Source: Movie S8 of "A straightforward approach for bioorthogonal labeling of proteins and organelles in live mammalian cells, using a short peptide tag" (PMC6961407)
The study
The authors test a short peptide tag (HA epitope, GGSG linker, one non-canonical amino acid, BCN-Lys) placed on proteins in cultured mammalian cells. A tetrazine-conjugated dye is meant to react with the BCN-Lys, so that the protein can be filmed live without a fluorescent protein.

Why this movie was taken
It is part of a photobleaching (FRAP) experiment on the endoplasmic reticulum (ER). COS7 cells express the tagged ER marker ER cb5 TM, labelled with TAMRA-tetrazine; grey level is TAMRA signal. Live spinning-disk confocal, 37 °C. A selected region was bleached with a 405 nm laser (100 ms) after four baseline time points. This is a single-panel zoom of the bleached region from Movie S7, which is a maximum projection of 3 z-slices; whether the bleached area fills the whole view is not stated. The interval is given as 2 s (movie caption) or 1.8 s (methods). The printed clock runs from 0 to 2 min 11 s. Scale bar 2 µm. Black bands above and below are empty frame.

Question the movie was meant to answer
How does the ER marker signal in the bleached region behave over time?

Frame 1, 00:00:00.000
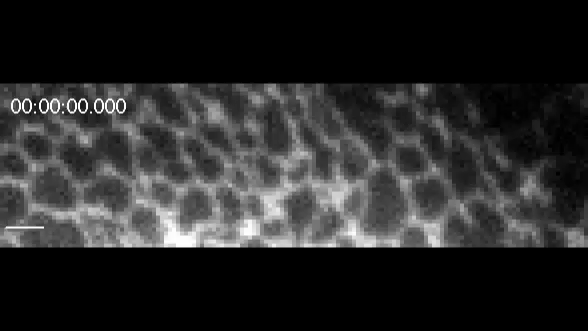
The endoplasmic reticulum (ER) in this stretch of a COS7 cell is an interconnected membrane network: narrow tubules meet at junctions and enclose patches of cytosol, with flatter or more tightly packed membrane in places. The marker, ER cb5 TM, carries the transmembrane segment of cytochrome b5, which from other work is known to anchor proteins in the ER membrane and leave them free to diffuse within it. TAMRA is covalently attached to its BCN-Lys, so signal along tubules reports where labelled marker resides. The greyer mesh interiors are probably a mixture of out-of-focus ER and tetrazine dye bound to charged tRNA, which gives cytosolic and nuclear background in COS7 cells (PMC6162220).

Bleaching will destroy the dye but should leave the membrane and protein in place. Any later return of signal would then come mainly from unbleached marker diffusing in through continuous membrane. A lasting deficit would suggest immobile marker, broken continuity or a depleted labelled pool.

The clock reads zero, within the four baseline time points, and the network is intact and well labelled: tubules outline meshes roughly 1 to 3 µm wide. Marker is most abundant along the side facing the nucleus; in the wider view of the same cell, dense perinuclear ER begins only about 3 µm beyond. Signal is very low at one distal corner. This is not the cell edge, which lies about 11 µm farther out on that flank, but a patch of cytoplasm with few ER tubules.

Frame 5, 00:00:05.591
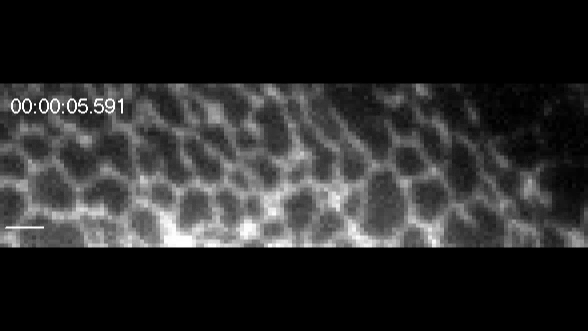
The ER is at steady state: labelled marker stays distributed along the same tubules and junctions, and no bleaching is visible yet. With time points about 1.86 s apart, 5.591 s is the fourth and last baseline point. Mean signal changes by only about 2%, upward if anything, so imaging itself destroys little dye over these seconds. A steady pattern does not mean still molecules: marker can diffuse quickly through the membrane while equal exchange keeps each tubule's signal unchanged.

The membrane scaffold also holds still. Tubules, junctions and meshes keep their places over 5.6 s, with no more than slight bending of their walls. Even an unfinished partition, a short stub of tubule projecting into a large mesh near the ER-poor patch, is present from the first time point and keeps its length and position. So little happens to the tubules in this time that a sudden, widespread signal drop would point to bleaching rather than loss of ER.

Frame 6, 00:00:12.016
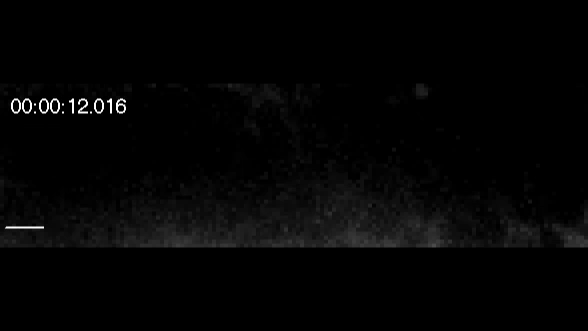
The bleach has struck: TAMRA on nearly all the tubule-bound marker in this stretch of ER has been destroyed, so tubules, junctions and dense patches go dark together, while the membrane and the protein are probably still there, unseen. Local remodelling could not erase a whole network within 6.4 s, and the loss follows no tubule or mesh. In the wider view of the same cell, only a sharp-edged rectangle darkens and the ER around it keeps its tubules and most of its signal, which rules out focus drift. This view lies inside that rectangle. Return of signal along the same meshes would be the test that the ER survived.

The remaining signal is a structureless haze, strongest on the side facing the nucleus. Out-of-focus light from the very bright perinuclear region next to it is the likeliest source, with cytosolic background and incomplete bleaching as possible contributors. The display's black level makes the loss look more complete than it is: in the wider view about a third of the signal above background remains. Weak patches at the opposite, distal edge probably mark the border with unbleached ER or the first marker entering there. Bleached and unbleached marker now meet at steep boundaries on all sides, so diffusion should carry labelled molecules inward. Recovery along tubules is not yet evident.

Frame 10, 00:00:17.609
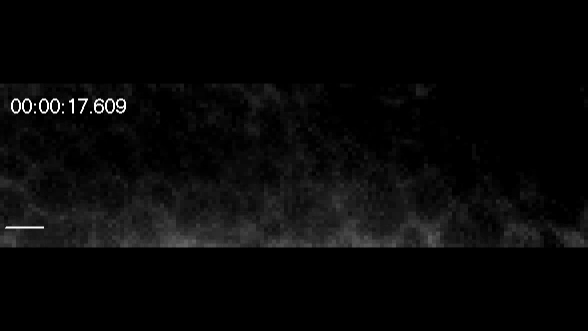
Unbleached marker is now entering the bleached ER through membrane that is evidently still continuous. Over 5.6 s the signal rises step by step, and faint tubule walls begin to outline dark meshes on the side facing the nucleus and on the lateral flank away from the ER-poor patch. Farther in, only dim threads appear, and the ER-poor corner stays dark.

The largest absolute gain is on the nuclear side, but that ER held most marker before bleaching and sits in the glow of the perinuclear region. As a share of the signal lost, recovery is only slightly higher there (about 13%) than toward the distal side (about 9%); the lateral flank leads with about 20%, and the flank with the ER-poor patch trails with about 5%. Marker therefore probably enters from several edges of the bleached rectangle. The speed fits lateral diffusion: ER membrane protein in COS7 cells was measured at about 1.3 µm²/s (PMC10432226), enough to spread roughly 3 to 4 µm through a network in this time. New synthesis and labelling would be far too slow. Spontaneous dye recovery should not favour an edge. Unbleached ER elsewhere in the cell dims by several percent over the same seconds, so a cell-wide brightening does not explain the rise. Recovery is still far from baseline.

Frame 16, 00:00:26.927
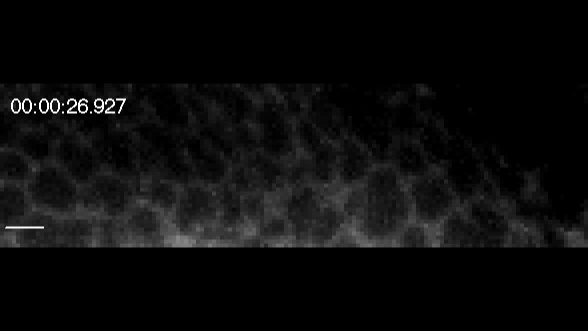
Labelled marker keeps spreading through the bleached ER, and enough has now arrived to make the network visible again. Signal rises throughout these 9.3 s, most steeply in the last 2 to 4 s; some unbleached ER elsewhere in the cell also brightens slightly just then, so a small focus change probably exaggerates that step. Near the nuclear side, what was mostly haze has sharpened into tubule walls and junctions around dark cytosolic meshes about 1 to 2.5 µm wide. They are the same meshes in the same places as before bleaching. This strengthens the case that the tubules survived and only their dye was lost, because building a new network would require visible tubule growth and fusion, which is not seen here.

Farther in, dim threads now join into partial meshes, and a faint strand runs along the border of the ER-poor patch. About a quarter of the lost signal is back on the nuclear side and in the middle, less toward the distal edge, so a modest gradient persists. That fits diffusion: the distance covered grows roughly with the square root of time, and detours around meshes slow it further. Marker density was also lower there from the start, so the remaining dimness does not by itself indicate immobile protein.

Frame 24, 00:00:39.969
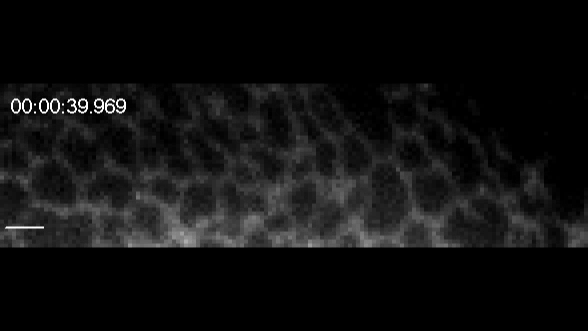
Labelled marker has now spread through most of the bleached ER, and its distribution is evening out. Over 13 s the signal rises wherever tubules lie. The gain is proportionally largest farther from the nucleus, where dim threads and partial meshes become recognizable tubule walls around dark cytosol, and strands along the ER-poor patch stand out better. About 35 to 40% of the lost signal is now back across nearly the whole length and most of the depth of the region; only the most distal strip lags. With the diffusion coefficient of about 1.3 µm²/s measured for ER membrane protein in COS7 cells (PMC10432226), roughly 30 s allows spread of about 8 to 9 µm through a network, comparable to the depth of this region.

The network carrying this traffic keeps its layout: the tall mesh and its neighbours persist, and the whole network shifts together by about 0.3 µm, as the cell or stage moves, rather than tubule by tubule. Tubule movement therefore probably contributes little, in line with simulations in which ER rearrangement hardly affects membrane-protein spread (PMC10432226), and marker moves mainly within the membrane. As the concentration difference shrinks, net inflow should slow. Signal remains below its prebleach level, but it is still rising, so the shortfall cannot yet be called an immobile fraction.

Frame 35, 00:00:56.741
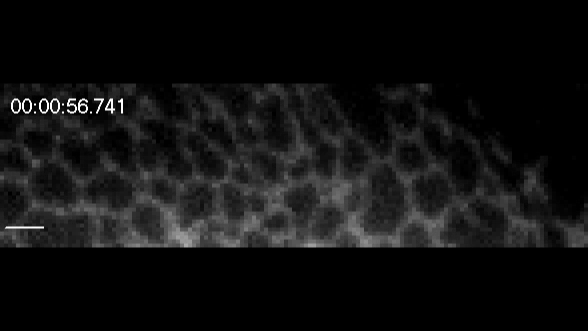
Recovery has entered a slower phase: labelled marker is still evening out through the network, but the steep inflow has eased. Over 16.8 s tubule walls in the middle and distal parts gain about 15%, while the ER on the nuclear side ends only about 3% higher. That near-stop is partly apparent: signal on the nuclear side dips by nearly a tenth around 47 to 50 s and then returns, and unbleached ER near the nucleus dips at the same time while the whole cell shifts by a fraction of a micrometre. A brief focus change is the likely cause, so marker probably kept arriving there too. A slowing rise is what diffusion predicts as bleached and unbleached molecules mix and the concentration difference driving net inflow shrinks. Dye loss from repeated imaging, or depletion of the surrounding labelled pool, could also flatten it.

The network is recognizably the same, with the tall mesh and its neighbours keeping their places. Walls of small meshes in the denser ER become easier to see, as expected when more marker fills tubules that were already there. The remaining gradient partly reflects the uneven marker density before bleaching, so it need not mean immobile protein.

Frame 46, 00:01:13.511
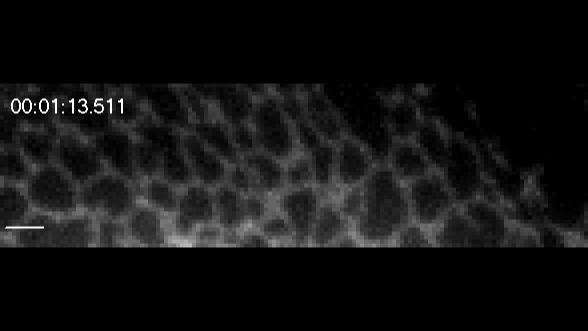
The labelled marker is approaching an even distribution through the continuous ER, so net inflow is now small. Over 16.8 s the tubule walls gain about 10% on the nuclear side, in the middle and distally alike, while the sparse ER beside the ER-poor patch hardly changes. Part of the gain near the nucleus is shared by unbleached ER there, which recovers from a brief dimming as the cell returns to its earlier position and probably focus. About 62 to 68 s after bleaching, marker has had time to cross this region, so the remaining slow gain likely reflects exchange with more distant ER. Exchange within the network can continue even when average signal barely rises.

The tall mesh and its neighbours keep their places, and once the small shift of the whole cell is allowed for, no tubule or mesh in this region changes lastingly. The membrane framework thus stays fixed while its labelled molecules are replaced, so the gain comes from marker moving in the membrane rather than from membrane rearranging. A near-plateau alone cannot separate immobile marker from imaging bleaching or a depleted labelled pool.

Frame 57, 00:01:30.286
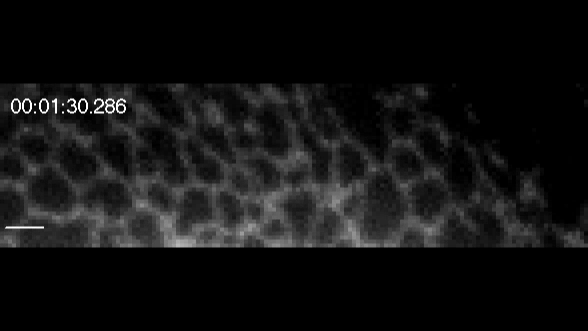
Net recovery has nearly stopped: labelled marker is now spread through the connected ER, and over 16.8 s the tubule walls on the nuclear side and in the middle gain only about 5%, less farther out. The sparse ER beside the ER-poor patch even fades by several percent, but unbleached ER on the same flank fades with it, so focus or imaging loss is a likelier cause than marker leaving. Marker molecules probably still exchange through the membrane, but roughly equal flow in both directions leaves little visible trace.

The ER framework is almost unchanged. The dense junction beside the tall mesh looks broader in one time point and more compact in the next, without a trend, so this is noise or jitter rather than a sheet drawing together. The clearest real change is small: in the dense ER on the opposite flank, a short tubule bordering a small mesh shifts by roughly half a micrometre. It probably slides along its neighbour, and it is too small and local to affect marker delivery to the rest of the network.

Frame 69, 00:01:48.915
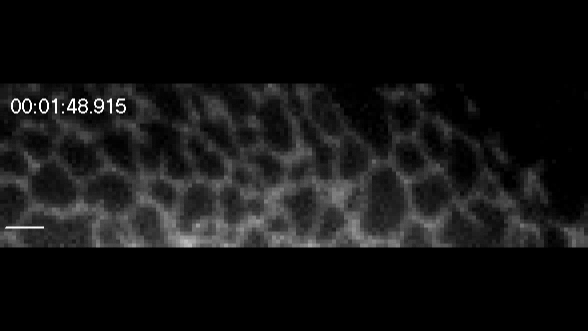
The marker is now close to a dynamic balance across the connected ER. Over 18.6 s, signal on the nuclear side and in the middle ends within a few percent of where it began. The sparse ER beside the ER-poor patch first fades and then regains about a fifth of its signal, abruptly at about 102 to 103 s; unbleached ER on the same flank falls and recovers with it as the cell shifts slightly, so this is probably focus rather than a new wave of marker. About 100 s after bleaching, inflow of labelled marker probably matches outflow, perhaps with slight dye loss from imaging. The plateau extends the previous interval, but a remaining shortfall still cannot be assigned to immobile protein.

The membrane keeps its layout. The tall mesh, the dense junction beside it and the small mesh between them stay the same apart from fluctuations between time points, and no opening of that small mesh lasts. Junctions keep their neighbours, so the routes for marker exchange stay intact.

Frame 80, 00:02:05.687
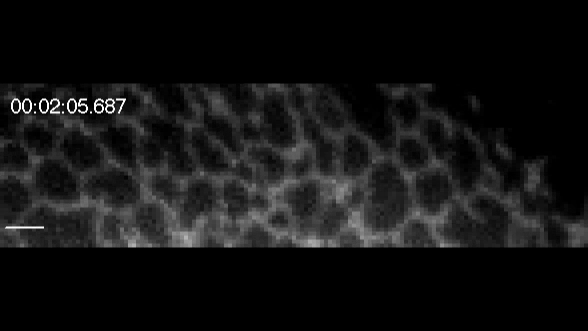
The ER has settled into a near-steady state: labelled marker still occupies the connected tubules and junctions, and its signal shows no sustained rise over these 16.8 s. After about 118 s it declines, ending 4 to 8% lower over most of the region, most on the nuclear side. Unbleached ER next to the nucleus loses more in the same seconds, about a fifth, as the whole cell shifts slightly again. The decline is therefore probably a focus change plus some dye loss from imaging, not membrane spreading or marker leaving this region. About two minutes after bleaching, the return of signal to the original network supports marker that is largely mobile in continuous membrane, though the mobile fraction cannot be read from these frames without correcting for such losses.

The framework also holds. The tall oval mesh keeps its neighbours, and the small mesh beside the dense junction fluctuates without a lasting change. Near the ER-poor patch, thin tubules shift by a fraction of a micrometre. Such small movements leave the connections between tubules as they were.

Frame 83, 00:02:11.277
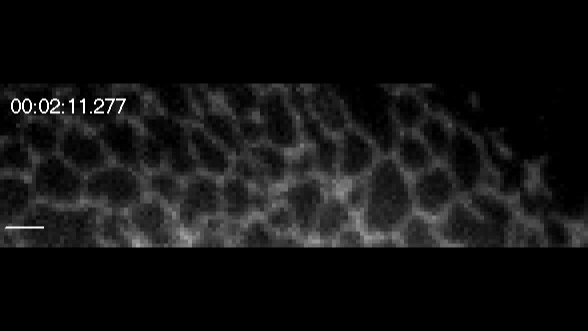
The ER ends the recording with labelled marker still spread along the connected tubules, but its signal falls by about 4 to 8% over these last 5.6 s, most on the nuclear side. Unbleached ER elsewhere in the cell fades too, by up to about a tenth near the nucleus, so this is a continuing cell-wide focus change or dye loss rather than marker leaving the region. Exchange of marker through the membrane probably continues unseen.

The network keeps its layout. The tall mesh and its neighbours hold their places, and the short stub inside a large mesh near the ER-poor patch, already there before bleaching, persists without completing a partition. Small differences in the dense ER from one time point to the next are within noise.

Taken together, the bleached ER regained marker within about two minutes, mostly in the first minute, half of the rise taking roughly 14 to 20 s. Marker returned along the original tubules from the edges of the bleached rectangle, with the largest absolute gain toward the nucleus. That supports a mobile membrane protein in continuous ER. In the wider view, about half of the lost signal came back before the final fading; unbleached ER dimmed as well, so the mobile share is probably larger than that.

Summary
The ER is a continuous membrane network in which a tail-anchored protein can diffuse from tubule to tubule. At baseline (0 to 5.6 s), labelled ER cb5 TM outlined stable tubules, junctions and denser patches in a stretch just outside the perinuclear region; the dark corner is ER-poor cytoplasm well inside the cell. By 12.0 s bleaching had destroyed the signal along tubules, leaving a haze that is mostly light from the bright perinuclear region. By 17.6 s labelled marker was returning from several edges of the bleached rectangle, with the largest absolute gain on the nuclear side and the largest share of lost signal on one lateral flank. Meshes reappeared by 26.9 s, and by 40 s recovery was nearly even across the region. The rise slowed by 56.7 s and nearly stopped by about 90 s. The fading after about 118 s was shared by unbleached ER. The same meshes reappeared in the same places and the layout held for two minutes, so the membrane survived while its visible marker was replaced, and tubule movement probably contributed little.

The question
Marker signal falls sharply, returns mostly within the first minute, with half of the rise in roughly 14 to 20 s, then levels off below its starting value. The movie answers this clearly in qualitative terms. Baseline is at 0 and 5.6 s, loss at 12.0 s, early return at 17.6 to 26.9 s, broad recovery at 40 to 73.5 s, and a near-plateau from 90.3 s to about 118 s. In the wider view of the same cell (Movie S7), signal above background falls to about a third of baseline and returns to about two thirds, so about half of the loss is regained. Unbleached ER in that cell dims by about 5 to 25% by then, depending on place, so part of the final shortfall is imaging loss, depletion of the labelled pool or focus rather than immobile protein. Recovery along the original meshes supports largely mobile marker in continuous ER. The speed is compatible with about 1.3 µm²/s measured for ER membrane protein in COS7 cells (PMC10432226). A firm mobile fraction needs raw intensities and a stable focus.

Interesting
First, recovery looks as if it came mainly from the nuclear side, but once normalised to what was lost it is nearly even with depth, and a lateral flank leads early. The apparent main supply route is largely higher marker density plus perinuclear glow. Confidence is moderate. Bleaching equal spots at several depths, compared with diffusion simulations on the traced network, would test it.

Second, mesh interiors look darker relative to their walls after recovery than before. The wider view does not show this: the interior-to-wall ratio is about 0.6 before bleaching and about 0.6 at 90 to 110 s. The black level of this zoom creates the impression, so it is no evidence for lost unbound dye. Confidence is good. Some cytosolic background is still likely, since dye-labelled tRNA gives one in COS7 cells (PMC6162220); a dye-labelled cell without the tagged protein would measure it.

Third, the network hardly remodelled in two minutes: meshes and junctions kept their places, a stub inside one mesh stayed unfinished throughout, and only a few short tubules shifted by about half a micrometre. Some junctions may be stabilised, perhaps by the cytoskeleton. Confidence is high for persistence and low for cause. Faster volumetric imaging with a microtubule label, with and without nocodazole, would test it.

